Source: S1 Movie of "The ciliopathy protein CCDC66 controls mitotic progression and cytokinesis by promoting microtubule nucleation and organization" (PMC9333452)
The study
CCDC66 is a microtubule-associated protein linked to ciliopathies and already known for a role in making primary cilia in non-dividing cells. The authors ask whether it also has a role in dividing human cells, using fixed and live imaging, depletion and biochemistry.

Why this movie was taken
It is part of the basic description of where the protein is in living cells. Human RPE1 cells (immortalised retinal pigment epithelium) stably express CCDC66 fused to the fluorescent protein mNeonGreen; there is no depletion or drug block. Microtubules are labelled with SiR-Tubulin (100 nM, overnight). Confocal imaging, one frame every 2 min. Left panel: both channels, with mNeonGreen-CCDC66 in green and SiR-Tubulin apparently in magenta (colours are not stated in the caption). Right panel: the green channel alone. The printed clock runs from 00:00 to 02:50; it is labelled min, but the frame interval and count fit hours:minutes (about 170 min). Scale bar 5 µm.

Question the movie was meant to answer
Where is CCDC66 in a living cell relative to the microtubules, and does its location change over the cell cycle?

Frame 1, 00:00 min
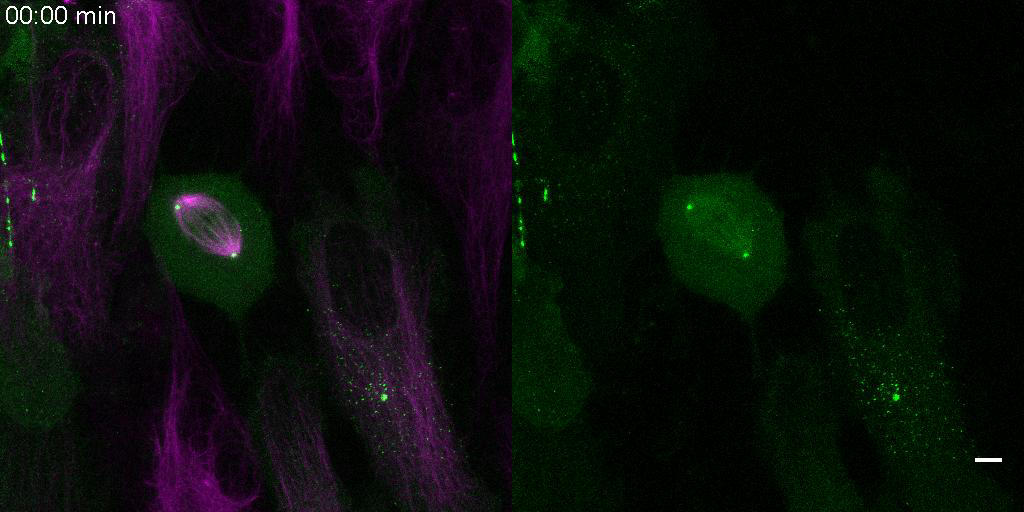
In these RPE1 cells, microtubules are rebuilt each cell cycle. In interphase they form long arrays that support cell shape and transport, and in mitosis they form a bipolar spindle, with its minus ends gathered at poles organised by the centrosomes, that captures and separates the chromosomes. The movie asks whether CCDC66, known for building cilia in non-dividing cells, follows this rebuilding.

One cell is already in mitosis. It has lost its interphase array and holds a compact, fusiform spindle, probably at or near metaphase; the chromosomes are unlabelled, so their alignment is inferred. mNeonGreen-CCDC66 concentrates in one focus at each pole, as expected for a centrosomal protein, with a weaker signal along the spindle fibres and a large diffuse pool in the cytoplasm.

The interphase neighbour below and beside it keeps long microtubule bundles around its nucleus. Its CCDC66 sits in one bright focus, probably the centrosome, amid scattered granules that resemble centriolar satellites, where CCDC66 is known to reside. The mitotic cell shows few such granules, consistent with satellites dispersing in mitosis and releasing protein to the cytoplasm, though expression differs between cells and one frame cannot show that transfer. Several neighbours have little detectable fusion protein.

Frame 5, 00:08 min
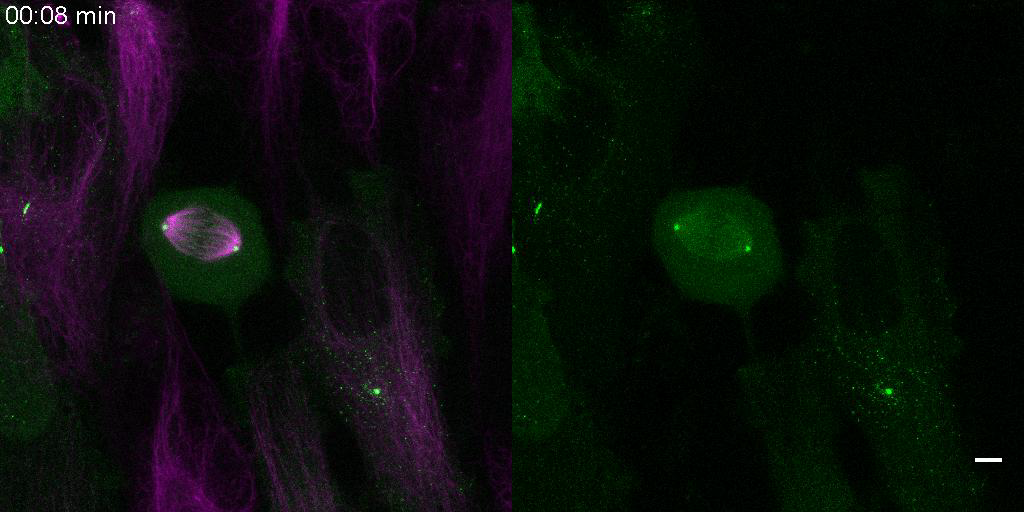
The mitotic cell is turning its spindle within the cytoplasm and has not begun to separate its chromosomes. The spindle axis swings by roughly 25° in two steps, about 15° in the first 2 min and 8° more between 00:04 and 00:06, then holds. The cell's outline and its thin attachment tail keep their orientation, so the spindle rotates rather than the whole cell. In other cells, cortical dynein pulling on astral microtubules drives such turning; that is probably the case here, and intermittent pulls would suit the stepwise motion, though the asters are too faint to follow.

The pole-to-pole distance stays near 13.5 µm, with no anaphase-like elongation, which supports the metaphase reading but does not show whether all chromosomes are aligned.

CCDC66 moves with both poles as compact foci and remains weakly along the fibres, as expected if it is bound to the centrosomes and spindle. In the interphase neighbour, the focus persists while the surrounding granules shift, consistent with mobile satellites around a centrosome.

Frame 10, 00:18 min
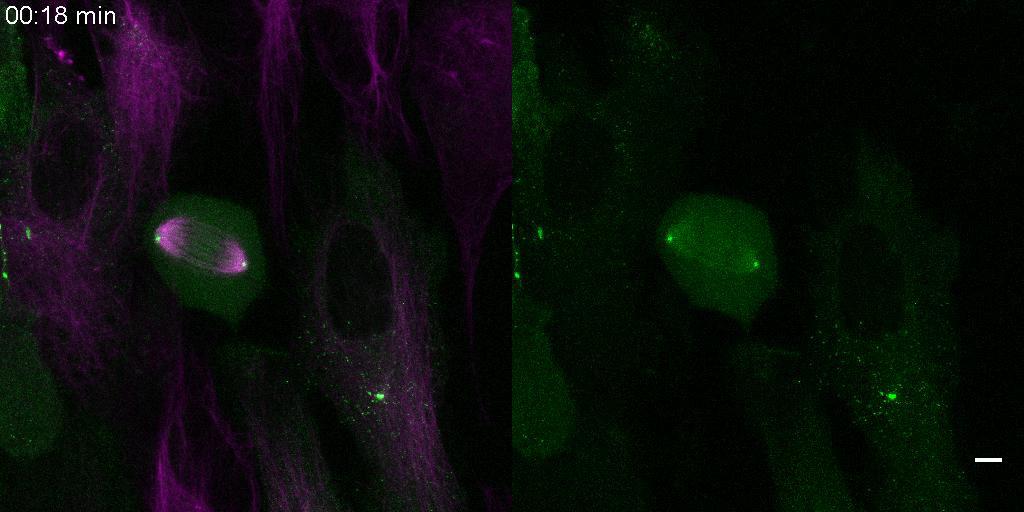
The cell enters anaphase between 00:16 and 00:18. Until then its spindle keeps nearly the same axis and shortens slightly, from about 13.5 to 12.5 µm between poles. Within the next 2 min the poles move apart to about 16 µm, the elongation (anaphase B) that was missing before. In other cells, the trigger is APC/C activation once all kinetochores are attached: separase then cuts cohesin and Cdk1 activity falls.

Microtubules now concentrate in two polar caps, and the middle of the spindle thins to sparse, nearly parallel fibres. This fits kinetochore fibres shortening toward the poles while an interpolar bundle remains and begins to form the central spindle. Chromosome separation is inferred, because the DNA is unlabelled. Midzone sliding and cortical dynein pulling probably both drive the elongation.

CCDC66 travels outward with the poles as compact foci, so it stays at the centrosomes through anaphase onset. Only faint signal spans the middle, with no clear midzone enrichment yet.

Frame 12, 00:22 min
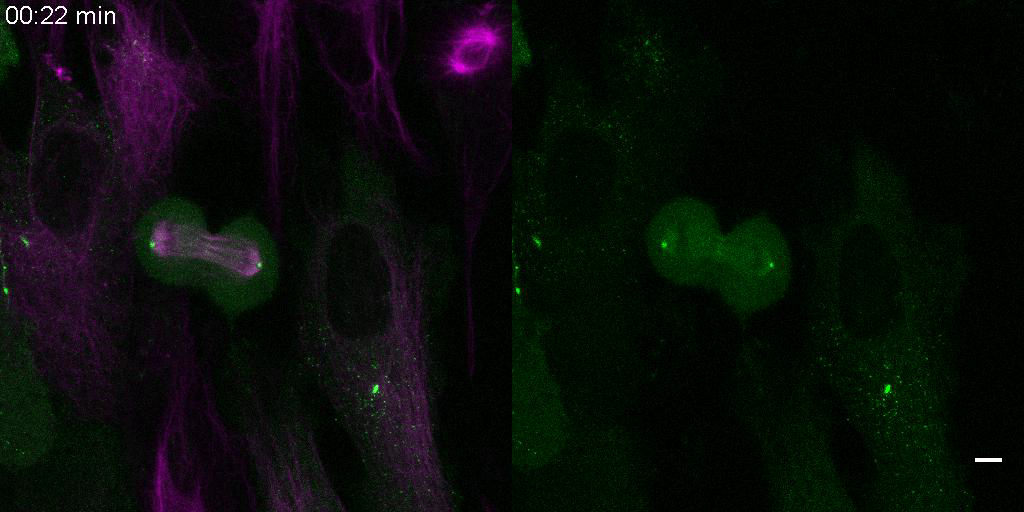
The dividing cell moves from anaphase into cytokinesis. Its poles separate from about 16 to 19 µm by 00:20, then only to about 20 µm by 00:22, so elongation is slowing as the furrow cuts in, deeper on one side. In other cells, the central spindle and asters direct RhoA activation and an actomyosin ring at the equator, which is probably what constricts here. The remaining midzone fibres gather into bundles.

CCDC66 stays at both poles, and a faint signal now follows the central spindle between the furrow walls, the first hint of midzone association. Dark bands just inside the poles, where the fusion protein is reduced, probably mark the separated chromosomes and support the inferred segregation.

A neighbour without detectable CCDC66 signal enters mitosis. Its two centrosomes were already separate, visible as faint tubulin foci 6-12 µm apart since the start, which fits late G2 or prophase. They brighten into asters by 00:20, and by 00:22 dense microtubules surround a dark centre, probably the chromosomes around nuclear envelope breakdown. Rounding into the focal plane may exaggerate the suddenness.

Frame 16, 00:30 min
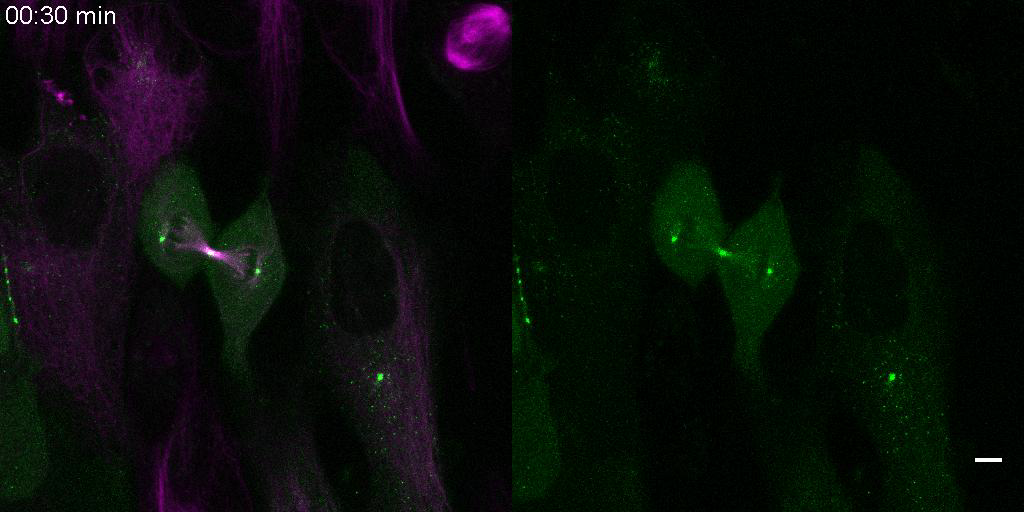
The cell finishes most of its furrowing and enters telophase. Between 00:22 and 00:24 the furrow narrows the equator from roughly 10 to 3 µm, squeezing the midzone fibres into one dense bundle, the likely precursor of the midbody. The poles stay about 19-20 µm apart until 00:28, then settle slightly closer, so spindle elongation has ended.

CCDC66 becomes clearly enriched at this bundle by 00:24 and forms a compact patch at its centre by 00:30, while both centrosomal foci persist. Gathering the fibres would concentrate any microtubule-bound protein, but active recruitment to the antiparallel overlap, where PRC1 acts in other cells, is also possible.

The polar caps fade and microtubules outline dark zones, probably reforming nuclei. The daughters lengthen and taper as they respread, still joined by the bridge; abscission is not seen. Sparse granules appear in their cytoplasm by 00:30, perhaps satellites reassembling.

The other mitotic neighbour builds its spindle. Its two asters sit at opposite ends of an oval microtubule mass that lengthens from about 12 to 15 µm and closes around the dark centre, as in prometaphase; fibres also cross that centre, so order between the poles is not yet clear.

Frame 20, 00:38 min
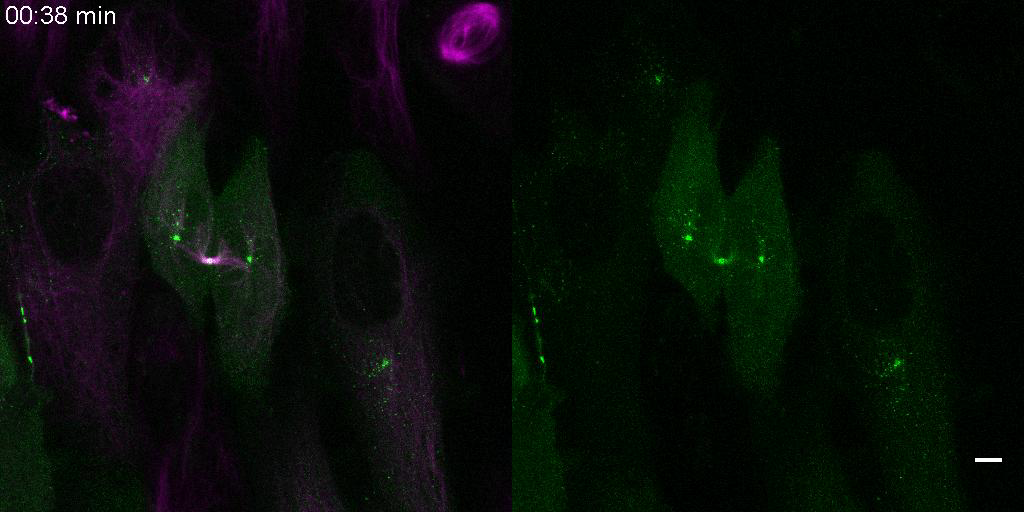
The daughters leave mitosis and start rebuilding interphase organisation while still joined by the bridge. Their centrosomes, marked by CCDC66, move steadily back toward the bridge, shortening their separation from about 19 to 14 µm, mostly by 00:36. In other cells, centrioles leave the poles and become mobile during cytokinesis, and how often they reach the bridge depends on the cell line [PMC2893098]. Here, relaxing spindle remnants and cell respreading could both contribute.

CCDC66 granules gather beside the centrosomes, most clearly in one daughter from 00:34. This supports satellite reassembly, probably as mitotic kinase activity falls, with dynein carrying granules along the new microtubules. Both daughters elongate across the division axis, and faint microtubules spread along their length as midzone fibres compact into a thinner bridge.

CCDC66 persists at the bridge's centre as one compact patch, suggesting stable midbody association. The bridge has not visibly severed.

The other mitotic neighbour keeps its oval spindle, about 15 µm long with two bright poles and a dense bundle still crossing its middle, so it probably remains in prometaphase.

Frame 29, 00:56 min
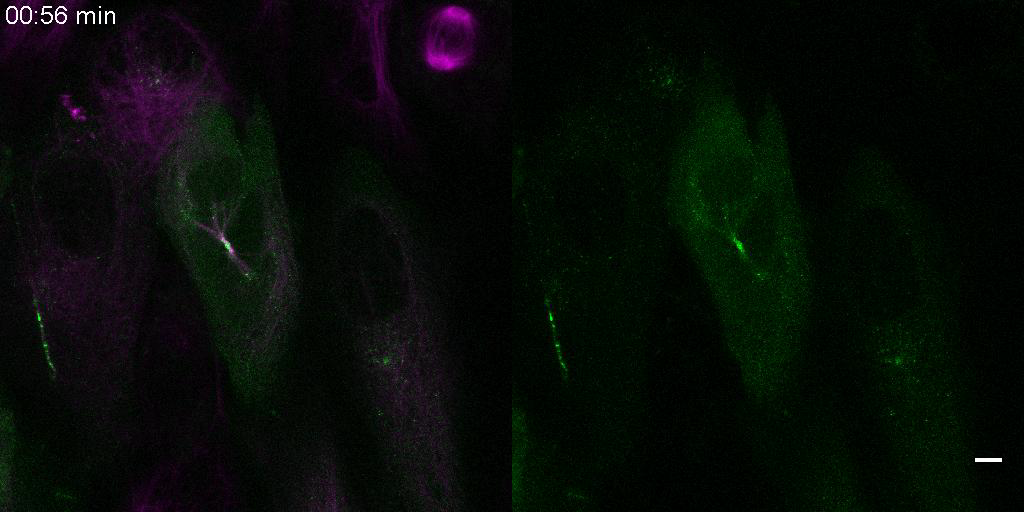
The daughters settle toward interphase side by side while their bridge stays intact. They spread against each other, closing the lower cleft by about 00:48, as the bridge tilts from nearly perpendicular to their long axes to clearly oblique. Daughter migration and respreading probably swing it. Two zones low in CCDC66 become rounder and larger, consistent with expanding nuclei. The upper daughter's is bordered by microtubules; the one beside the bridge has a less complete border and could instead be a gap between the cells.

CCDC66 remains concentrated on the bridge for the whole interval, lengthening into an elongated patch. This sustained signal supports stable binding to midbody microtubules. The centrosomal focus fades early in one daughter; in the other it persists beside clustered granules through 00:52, then is indistinct at 00:56. Because signal also dims in an interphase neighbour, a focal shift is likelier than release.

The other mitotic cell completes a barrel-shaped bipolar spindle, with bright poles about 8 µm apart and fibres now running straight between them, as at metaphase. Without detectable fusion protein, it says nothing about CCDC66.

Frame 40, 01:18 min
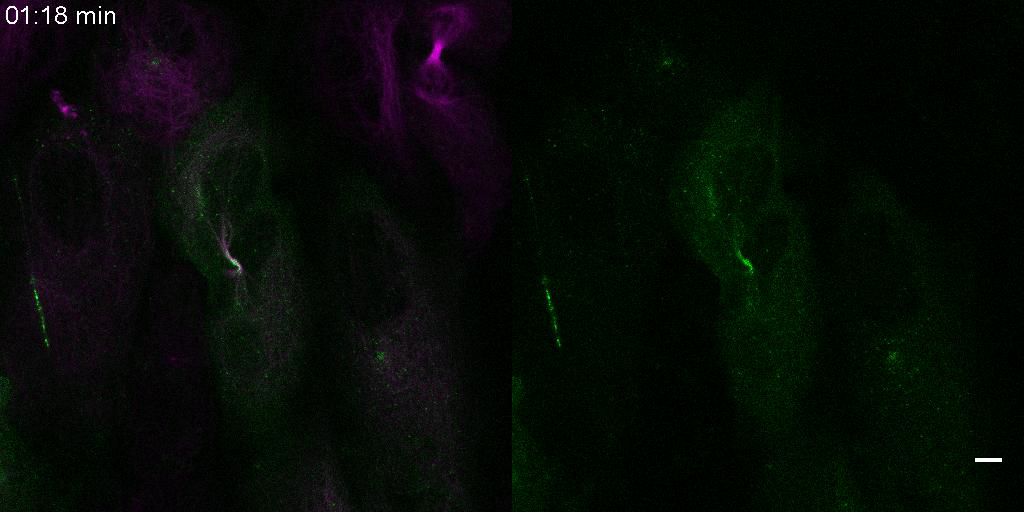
The daughters rearrange from side by side toward end to end while still tethered by their bridge. By about 01:08 the right daughter has withdrawn its upper extension and shifted down along its sister, probably as the two respread and crawl in opposite directions. The bridge kinks by 01:04 and then bends, and its microtubules fan into both cells. It therefore probably transmits their pull, and abscission is still not visible.

CCDC66 stays concentrated along the middle of the bent bridge, about an hour after furrowing, which strengthens the case for stable midbody-microtubule binding. In the upper daughter, granules remain near the nucleus and faint signal follows curved interphase microtubules. The interphase neighbour's focus sharpens at 01:00 and then fades again, supporting focal drift over protein loss.

The cell without detectable fusion protein enters anaphase by 01:08, its poles moving from about 8 to 13 µm apart by 01:10. It furrows at 01:12, holds a dense midzone bundle by 01:14, and by 01:18 sends microtubules into a respreading daughter. Its sequence resembles that of the expressing cell, so the fusion protein does not grossly disrupt division, as far as one cell of each kind can show.

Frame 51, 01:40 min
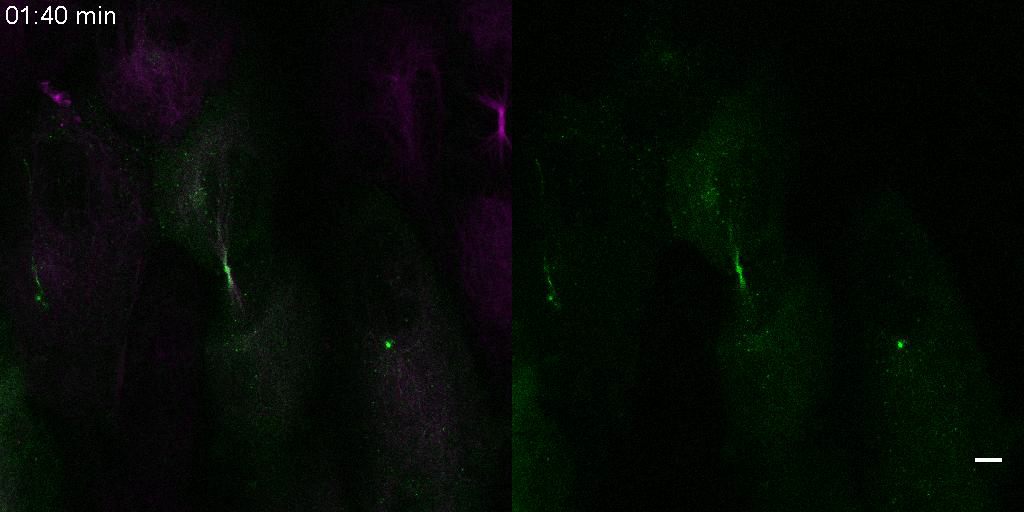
The daughters pull into line while staying tethered, and their bridge straightens under what is probably mounting tension. The bridge remains bent through 01:28, then runs nearly straight between the two cells by 01:32-01:40, as the cleft beside it opens. Microtubules still splay into both daughters, so abscission has not occurred. CCDC66 stays along the bridge through this reshaping, extending the evidence for stable binding. Granules cluster beside the upper daughter's nucleus, consistent with satellites around its centrosome.

The interphase neighbour's focus is compact again at 01:26, softens, then is bright by 01:36, as expected for a centrosome crossing the focal plane.

In another neighbour, a CCDC66-rich filament near the cell edge spans about 34 µm at 01:28, counting its faint part. At 01:30-01:32 its lower end buckles into a hook, and by 01:40 its bright segment has shrunk from about 12 to 5 µm and its whole length to nearly 28 µm. With little tubulin signal, it could be a thin microtubule bundle or an old bridge. Release of a stretched lower end would explain the hook and shortening, but focal shift may contribute.

The cell without detectable fusion protein also keeps its bridge, with fanning microtubules.

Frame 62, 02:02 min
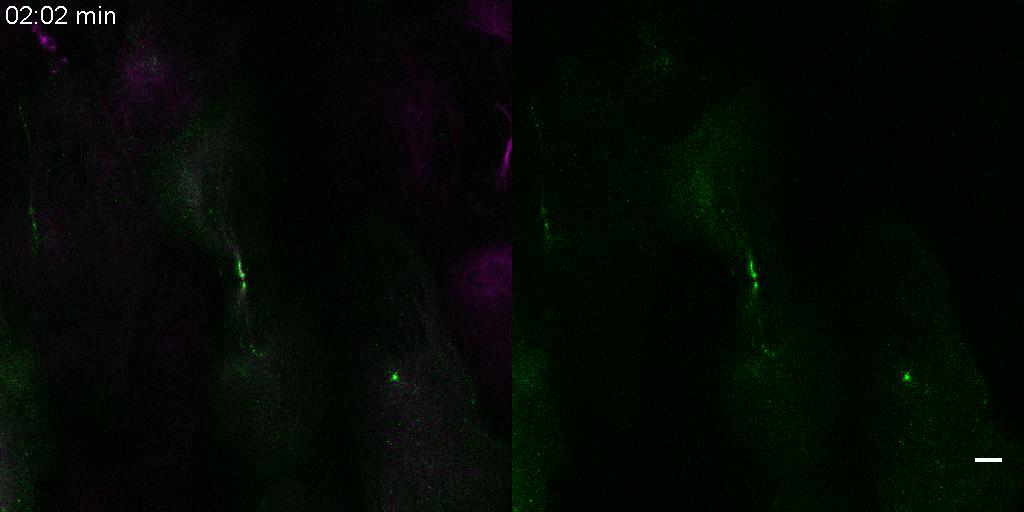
The daughters pull further apart in line, stretching the bridge into longer, narrower microtubule arms. The upper daughter tapers toward it while the lower cell body retreats. Microtubules still reach both cells, so abscission is not visible.

CCDC66 changes from one elongated patch into two unequal, aligned accumulations. They separate from 01:52 and by 02:02 lie about 2 µm apart: a long upper one that ends in a bright knob, and a small lower one beyond a dim gap. Tubulin also drops in the gap. This could be the dense midbody core, which other proteins flank in other cells, or bridge microtubules thinning on one side of a midbody that lies in the knob. A focal shift is possible, and the gap need not be a cut. In the lower daughter, granules cluster where the microtubule arm ends, perhaps near its centrosome.

The interphase neighbour's focus travels about 6 µm with its retreating cell edge, consistent with a centrosome carried by migration.

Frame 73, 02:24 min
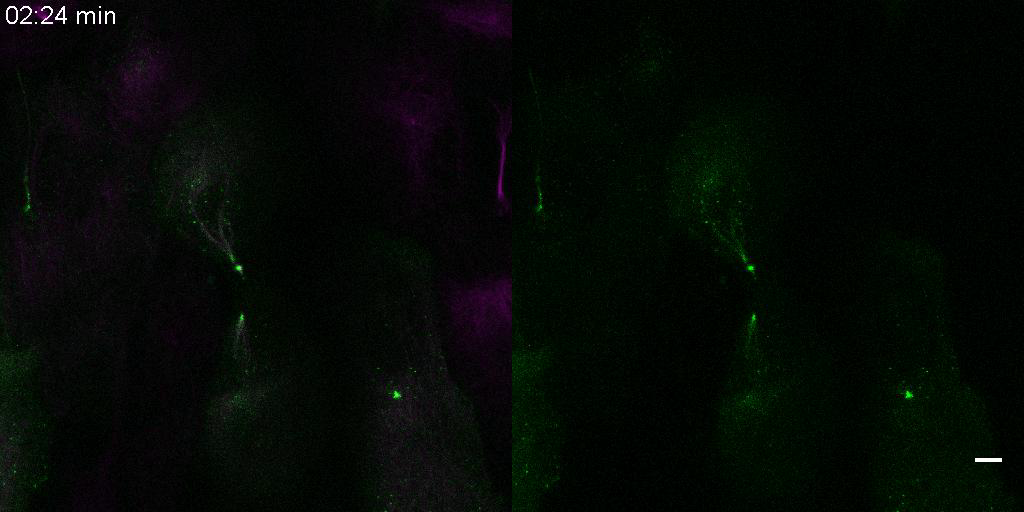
The daughters finally sever the microtubule connection between them, about 1 h 50 min after furrowing. Their two CCDC66 accumulations stay roughly 2-2.5 µm apart through 02:12, then lie nearly 4 µm apart at 02:14, 5 µm at 02:16, 7 µm at 02:20 and 9 µm at 02:24, with no tubulin signal visible between them. In other cells, spastin cuts bridge microtubules and ESCRT-III constricts the membrane beside the midbody, as probably happens here. The membrane is unlabelled, so a thin tether could remain and complete abscission is inferred.

The lower end retreats about 5 µm and the upper one only about 2 µm. The ends part at less than 1 µm per minute, so withdrawal of the lower daughter's body probably sets the pace, with or without some release of bridge tension. CCDC66 stays at the tips of both microtubule fans, and the upper patch condenses into a bright focus. That focus may include the midbody remnant if the cut fell on its lower side. CCDC66 granules now dot the upper daughter's fanning microtubules, while the interphase neighbour keeps its centrosomal focus.

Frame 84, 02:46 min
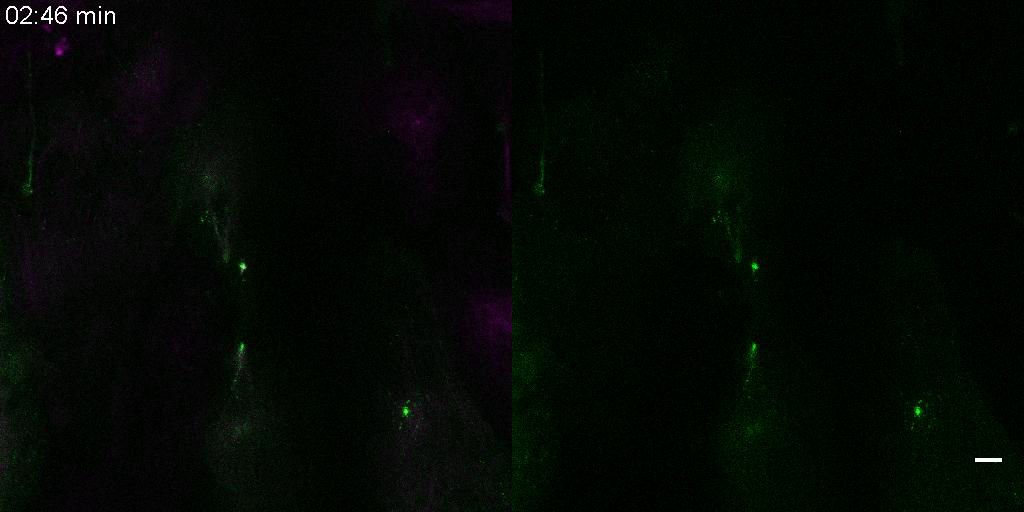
The upper daughter now loses its microtubule link to the midbody as well, so the bridge appears to have been cut on both sides and left a midbody remnant between the cells. The bright CCDC66 focus still caps the upper fan at 02:32. By 02:34 a gap without tubulin separates them, already about 3 µm from fan tip to focus, and it stays 3-3.5 µm through 02:46. In other cells, a cut on one side of the midbody is usually followed by one on the other, which frees the remnant [PMC9730121]. The focus keeps its tubulin signal and moves less than 2 µm, which supports the earlier idea that it contains the remnant and that the first cut fell below it. It may be stuck to the substrate or held by an unlabelled membrane tether.

The lower arm's CCDC66-capped tip retreats further, from about 9 to 15 µm away, more slowly after 02:32. CCDC66 therefore persists both on the remnant and at this cut microtubule end. In each daughter, a faint focus with nearby granules marks where microtubules converge, probably the centrosome. The interphase neighbour's centrosome shifts about 3 µm, with its satellite-like granules rearranging around it.

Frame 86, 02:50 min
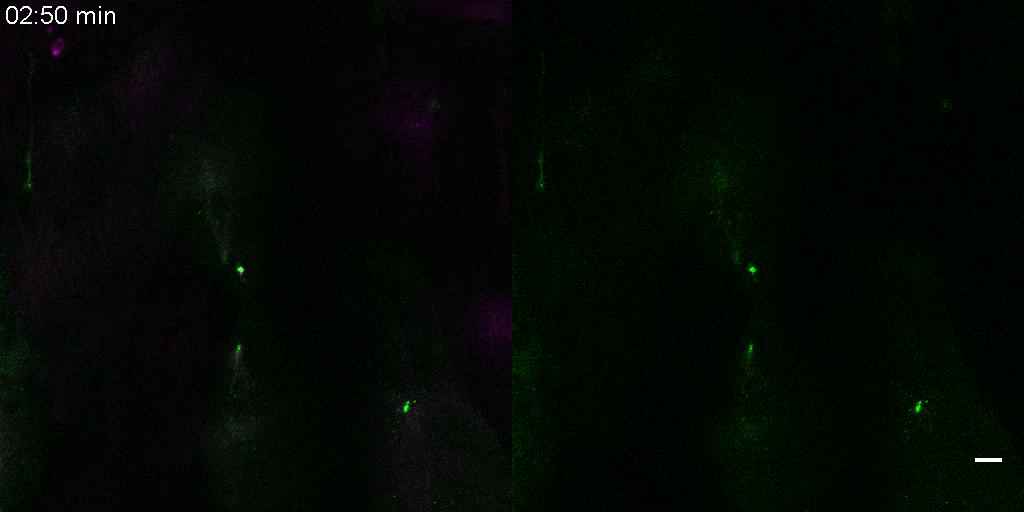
The separated daughters have nearly stopped moving apart. The CCDC66-marked remnant stays about 14.5 µm from the lower arm's tip and about 3.5 µm from the upper fan. Any tension from the cut bridge has therefore probably been released, though the plateau lasts only a few minutes, and neither daughter visibly takes up the remnant. CCDC66 persists on the remnant, along with tubulin, and more weakly at the lower tip. The upper daughter's granules fade, which could be satellite movement or focal drift.

The interphase neighbour's centrosomal focus becomes elongated, with granules regrouped on one side. Two centrioles or an abutting satellite could produce this shape, and the resolution cannot decide.

Over the whole movie, CCDC66 changes location with the cell cycle: centrosome and satellite-like granules in interphase, poles and weakly the spindle fibres in mitosis, then the central spindle, the bridge and its remnant. Its position follows the microtubules as they are rebuilt, which suggests roles in division, but localisation alone cannot show function.

